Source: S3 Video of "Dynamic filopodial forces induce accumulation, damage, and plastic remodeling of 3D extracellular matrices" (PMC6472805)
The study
The authors embed human cells in three-dimensional gels of fluorescently labelled fibrin or collagen I, image cells and fibres by confocal microscopy, and compare the measurements with computer simulations, to study the mechanical interaction between cells and the extracellular matrix.

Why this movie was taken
It belongs to the experiments imaged soon after seeding, without the Cytochalasin D (actin polymerization inhibitor) pre-treatment used in other experiments. MDA-MB-231 human breast cancer cells express LifeAct, which labels F-actin (green). They sit inside a 1.5 mg/mL rat tail collagen I gel whose fibres carry a fluorescent dye (white). It is a single overlay panel of both channels; each frame is a maximum intensity projection of a z-stack. No drug treatment is stated for this movie. Playback is accelerated 1000x; the interval between frames is not stated and no clock is printed. 23 frames. Scale bar 20 µm.

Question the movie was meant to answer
How do the F-actin of the cells and the collagen fibres around them behave over time, and is there any relation between the two?

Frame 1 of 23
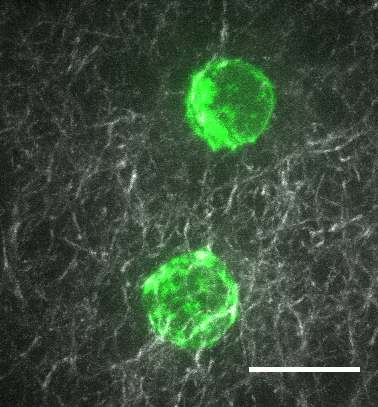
Two MDA-MB-231 breast cancer cells sit in a collagen I network that they can pull on but have not yet visibly remodelled. In such cells, actin filaments beneath the membrane form a cortex that myosin II contracts, while polymerizing actin pushes out protrusions. Integrins can couple that actin to collagen, so inward actin flow or contraction can haul fibres toward the cell; the fibres are thin and crosslinked, so a local pull can spread through the network. The experiment asks whether fibres move and gather where and when F-actin is active.

Both cells are still round, about 17 µm across, as expected soon after seeding, with no long protrusions. LifeAct shows that their F-actin is already uneven. The upper cell has a thin cortical rim but a thick actin accumulation along one flank, a possible early polarity, and a collagen fibre that meets its far side runs on along that same flank. The lower cell carries patches around its cortex, and some coincide with collagen: a fibre meets its apex facing the other cell, and others reach or cross its far side. These are probably early adhesions, although the projection could superimpose fibres lying above or below the cell. Most of the surrounding collagen is a loose mesh without a dense shell around either cell, so any recruitment is at most local so far.

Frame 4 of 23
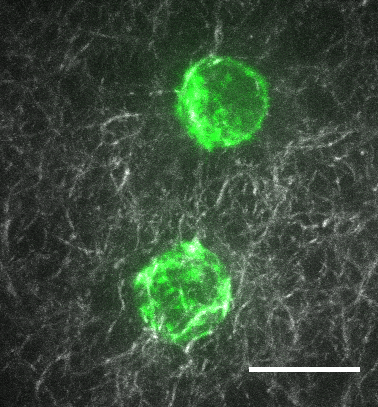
The two cells are already drawing closer, so they are probably pulling on the shared network rather than only probing it. Their centres come about 1 µm nearer and the gap between them narrows by up to 2 µm, mainly at the lower cell. Its rounded apex draws into a small cusp that runs into the collagen strand and persists. This could be actin polymerizing outward along the fibre, or tension pulling the membrane into a point at an anchored site; shape alone cannot separate them. A collagen fibre still crosses the cell's far side with LifeAct following it, supporting engagement there.

The whole gel drifts, but drift cannot explain the approach: fibres around and ahead of the lower cell move toward its neighbour about twice as far as distant ones, so a patch of matrix is moving with the cell.

The upper cell's actin-rich flank has become more ragged, with a tiny spike facing a thin collagen strand now visible outside it, perhaps the start of probing. Its opposite side stays thin and smooth. Neither cell has spread, and no dense collagen shell has formed; any fibre recruitment remains slight.

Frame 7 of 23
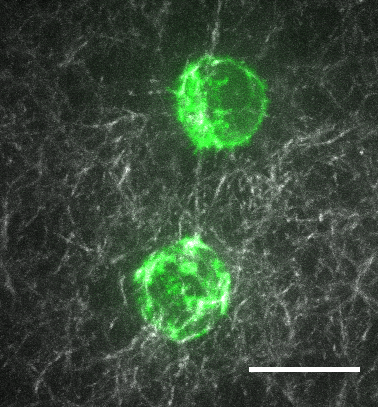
Collagen between the cells is probably coming under tension, because a thin, straight strand now links the lower cell's actin-rich cusp to the actin-rich base of the upper cell. Only faint pieces of this line were visible before, and it became clearer gradually. Two contractile cells pulling on one network would align and straighten the fibres between them, although focal drift bringing the strand into the projected stack could also contribute. The cusp has persisted without lengthening much, which fits an anchored, loaded site better than rapid protrusion.

The upper cell has become more polarized: F-actin is packed into its flank and base, overlapped there by more collagen signal, and short filopodia-like spikes point into the gel. The opposite cortex stays mostly thin. Beside that flank, an arched fibre has flattened, perhaps pulled straight.

In the lower cell, the smooth actin-collagen band has kinked sharply, suggesting that cortical forces are bending an attached fibre. Both cell bodies remain round, so any pulling is happening without cell spreading.

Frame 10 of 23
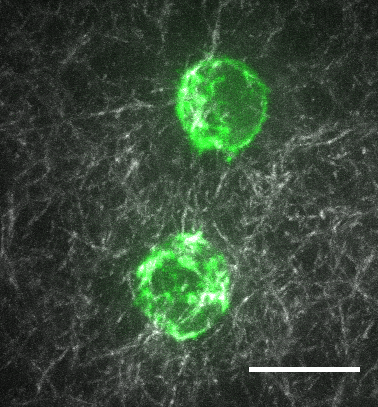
Collagen is building up on the upper cell's actin-rich flank, as expected if that cortex is capturing fibres and holding them. The collagen signal over the flank has risen by about a third since frame 7, while it hardly changes along the thin, smooth cortex opposite. LifeAct in the flank does not rise with it, so fibres are accumulating on actin that was already there. Beside the flank, a fibre has straightened further and now points at the cell, its near end closer, consistent with traction although the flank's spike is gone. A small actin-rich protrusion has appeared at the base and persisted, facing a collagen strand, so probing has probably shifted there.

The lower cell is also drawing nearby collagen inward: a short fibre lying beside its flank closes a gap of roughly 2-3 µm to about 1 µm or less, while the cell outline barely changes. This relative movement cannot be uniform drift, and it fits pulling through adhesions, perhaps via fibres too faint to see. At its apex, the single cusp has broadened into a blunter actin patch overlapped by collagen, as if the cell were spreading its grip over several fibres.

The straight strand between the cells has faded, which weakens my earlier reading of it as a stable, tensed bridge; it may have detached, bent or left the imaged stack. Both bodies remain nearly round.

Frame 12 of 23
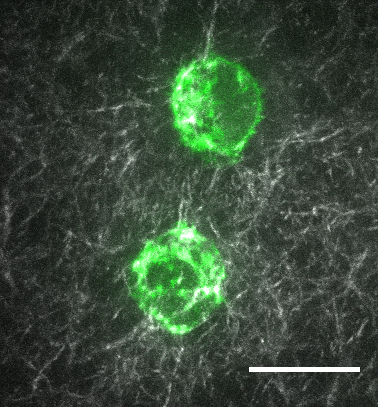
The two cells now approach each other faster, which supports mechanical coupling through the collagen even though no single bridge persists. The gap between their facing sides narrows by about 2 µm in only two frames, more than over the previous three, mostly because the lower cell advances relative to distant fibres. Fibres ahead of, beside and behind that cell travel with it, while far ones barely follow, so a patch of matrix is being displaced rather than the cell sliding through it. Local gel movement is another possible cause.

At the lower cell's apex, F-actin sharpens into a tip along the collagen strand, while a collagen-rich patch sits behind that tip. Polymerization may be extending the grip forward as inward actin flow retains captured collagen.

The upper cell begins to elongate along the line joining the cells, so it is no longer quite round. It replaces its base spike with a broader, dim LifeAct fan facing its neighbour, probably a young lamella or bleb. On its opposite side, a fibre meeting the cortex becomes straighter, as expected if it is being loaded.

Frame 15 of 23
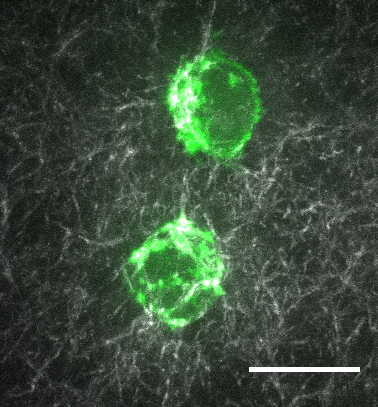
The lower cell is gathering collagen at its leading apex: two strands that met it separately converge into one line ending on an actin-rich tip. The collagen-rich patch behind that tip persists, as expected if adhesions hold fibres while inward actin flow or contraction bundles them. The gap to its neighbour narrows by nearly another 2 µm, almost all of it by frame 14, and then the approach pauses. A short actin-rich spike also emerges and persists where the kinked band reaches its flank, suggesting a second engagement site.

The upper cell packs more collagen onto its ragged, spiky flank, where the signal rises by about a quarter since frame 12 while the opposite cortex gains almost none. Its F-actin clears from the middle of the cell but does not measurably rise in the flank, so the brighter flank mainly reports captured fibres. The fibre facing this flank comes nearer, narrowing the gap from about 3 to 1.5 µm, which again links pulling to the actin-rich side. Its dim basal fan shrinks to remnants, some touching the end of a second, short strand, while a blunt, actin-rich protrusion forms closer to the flank. A faint LifeAct extension now lies beside the fibre on the cell's far side, but has yet to prove lasting.

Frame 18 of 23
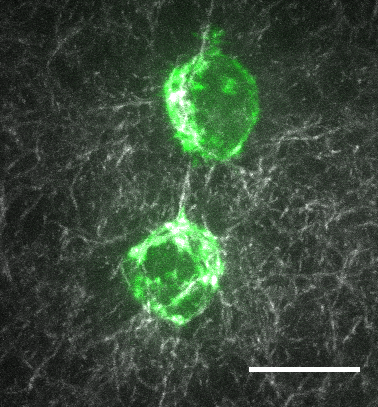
The collagen between the cells is probably being bundled and pulled taut. The strand at the lower cell's apex brightens and straightens into an almost continuous line, ending next to a small, dim LifeAct patch at the upper cell's base. The cells' centres come no closer meanwhile, so the fibres are reorganizing without further approach. F-actin then extends about 1 µm up that strand as a narrow tip, after the line has become continuous, which favours polymerization along a held fibre, although tension drawing out the membrane remains possible.

The upper cell's far-side extension proves lasting: it brightens and becomes a small branched actin cluster beside its fibre, about 4 µm from the body. That fibre still runs on into the collagen along the actin-rich flank, now a dense band, suggesting that this flank engages fibres along its length, though projection could superimpose them. The fibre facing the flank stays about 1.5 µm away, so pulling there has either stopped or is balanced. The lower cell's side spike has withdrawn, so my second engagement site there was at most transient.

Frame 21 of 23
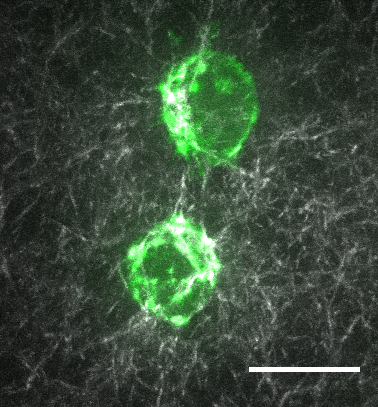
The lower cell is withdrawing its actin tip and probably losing some tension on the collagen strand between the cells. The tip first stays extended along the strand, then shortens by about 1 µm into a blunt, LifeAct-rich patch. As it does, the strand bends and splits near the cell into two branches, so the bundling I described was at least partly reversible, unless the fibres merely overlapped in projection. A collagen-rich actin patch strengthens on the same cell's shoulder, where a side strand meets it, suggesting that its grip is shifting.

The upper cell meanwhile sends a dim, ragged LifeAct protrusion from its base, which reaches a second, short strand and aligns with it before fading somewhat. This favours active probing along fibres. Its far-side actin cluster dims, while a separate patch appears nearby, so that extension is being remodelled. The actin-rich flank keeps its collagen overlap, but the fibre facing it comes no closer, so traction there has stalled or is balanced by network resistance.

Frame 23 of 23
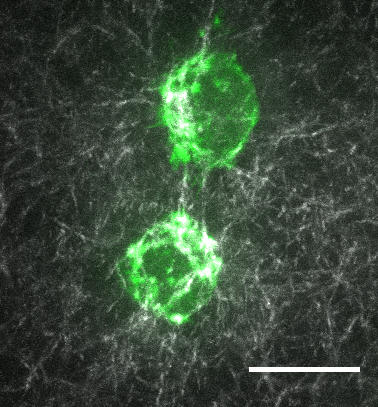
The cells appear to be retightening the collagen between them, so the slack I described last time was brief. The bent strand straightens again over both frames, although its two branches stay distinct at the lower cell's apex, which pushes forward by just under 1 µm while its far side stays put. At the strand's other end, the upper cell's actin-rich flank extends a blunt, ragged protrusion toward its neighbour, and dim, thin LifeAct processes reach along both strands, together advancing about 2 µm, probably by polymerization. The second, short strand now continues faintly to the lower cell's collagen-rich shoulder, suggesting a parallel link, though projection could join separate fibres.

The upper cell also sends a thin filopodium from its flank. On its far side, one actin patch all but disappears and small LifeAct spots lie farther along the fibre.

Across the movie, the lower cell stayed compact while the upper cell elongated toward its neighbour. Collagen on the upper flank nearly doubled, and on the lower cell it gathered at the apex and one shoulder, while the thin cortex opposite gained little. The match with F-actin is therefore regional: the upper base was as actin-rich as the flank yet gained little collagen. This supports actin-collagen coupling at certain sites, but cannot establish which leads.

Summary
The two breast cancer cells behave as small contractile units gripping a shared collagen network. Actin probably couples through integrin adhesions to nearby fibres, so protrusion extends the grip while contraction or inward actin flow gathers collagen. No clock is printed, but the paper's displacement movie of what appears to be the same two cells, mirrored, matches this one frame for frame and is labelled 120 s per frame. The 23 frames therefore probably span about 44 minutes.

In frame 1 both cells are round and collagen overlaps their actin at only a few places. The cells approach from the first frames, fastest between frames 9 and 14, then pause until about frame 18. Over the movie their centres close from about 36 to 29 µm, partly because the upper cell elongates toward its neighbour, while distant fibres follow only partly. Collagen over the upper cell's actin-rich flank roughly doubles by frame 18, and it also accumulates at the lower cell's apex and shoulder. By frame 18 an almost continuous, straight strand spans the gap and the lower cell's actin tip extends along it. The strand slackened around frame 21 and was straight again by frame 23, with thin LifeAct processes from the upper cell along it.

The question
The movie answers partly. F-actin is dynamic and uneven, with patches, tips and spikes that form and withdraw within a few frames. Collagen behaves differently: it gathers and mostly stays. In the upper cell the gain is on the actin-rich flank, while the thin, smooth cortex gains little (frames 1, 12 and 18). In the lower cell it is at the apex and shoulder (frames 1, 12 and 23).

The relation is regional rather than exact. The upper cell's base had as much LifeAct as the flank and gained little collagen, and in the lower cell LifeAct and collagen hardly correlate point by point. LifeAct did not measurably rise where collagen accumulated, although the brightest overlaps are clipped and cannot be measured. The upper flank already had a fibre along it in frame 1, so capture may need both actin and a fibre in reach.

The strand became continuous before the lower tip (frame 18) and the upper cell's thin processes (frame 22) extended along it. Between pairs of fibroblasts, too, a dense tract is reported first and filopodia then grow along it (PMC11244807). The slackening as the tip shortened (frame 21) hints at the reverse influence, but happened once.

The movie does not establish cause: forces and adhesions are unlabelled, no inhibitor is compared, projection can superimpose fibres on a cell, and there are only two cells.

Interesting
1. The lower cell holds a clear, rounded zone by frame 12 that persists to frame 23. LifeAct there is only modestly lower than in the rest of the cell; the zone stands out mainly because collagen gathers around but not over it. It is probably the nucleus, with fibres collecting on the cortex beside it. I am moderately sure of its identity, less of the cause. A nuclear dye with z-resolved imaging, with and without blebbistatin, would test this.

2. LifeAct spots lie along the upper cell's far-side fibre, apparently separate from the body (frame 23), where a branched cluster stood in frame 18. They could be parts of a thin protrusion with little F-actin between them, or fragments left on collagen. I am unsure which. A membrane marker and faster imaging would show whether membrane connects them.

3. A collagen fibre crosses the lower cell throughout, kinking by frame 7 and later straightening. LifeAct is clearly enriched along it only early (frame 4); later its brightness is mostly collagen. The fibre may indent the cortex and organize a long-lived adhesion. My confidence is low because of projection. Single z-sections with tagged paxillin, plus integrin β1 blocking, would test it.

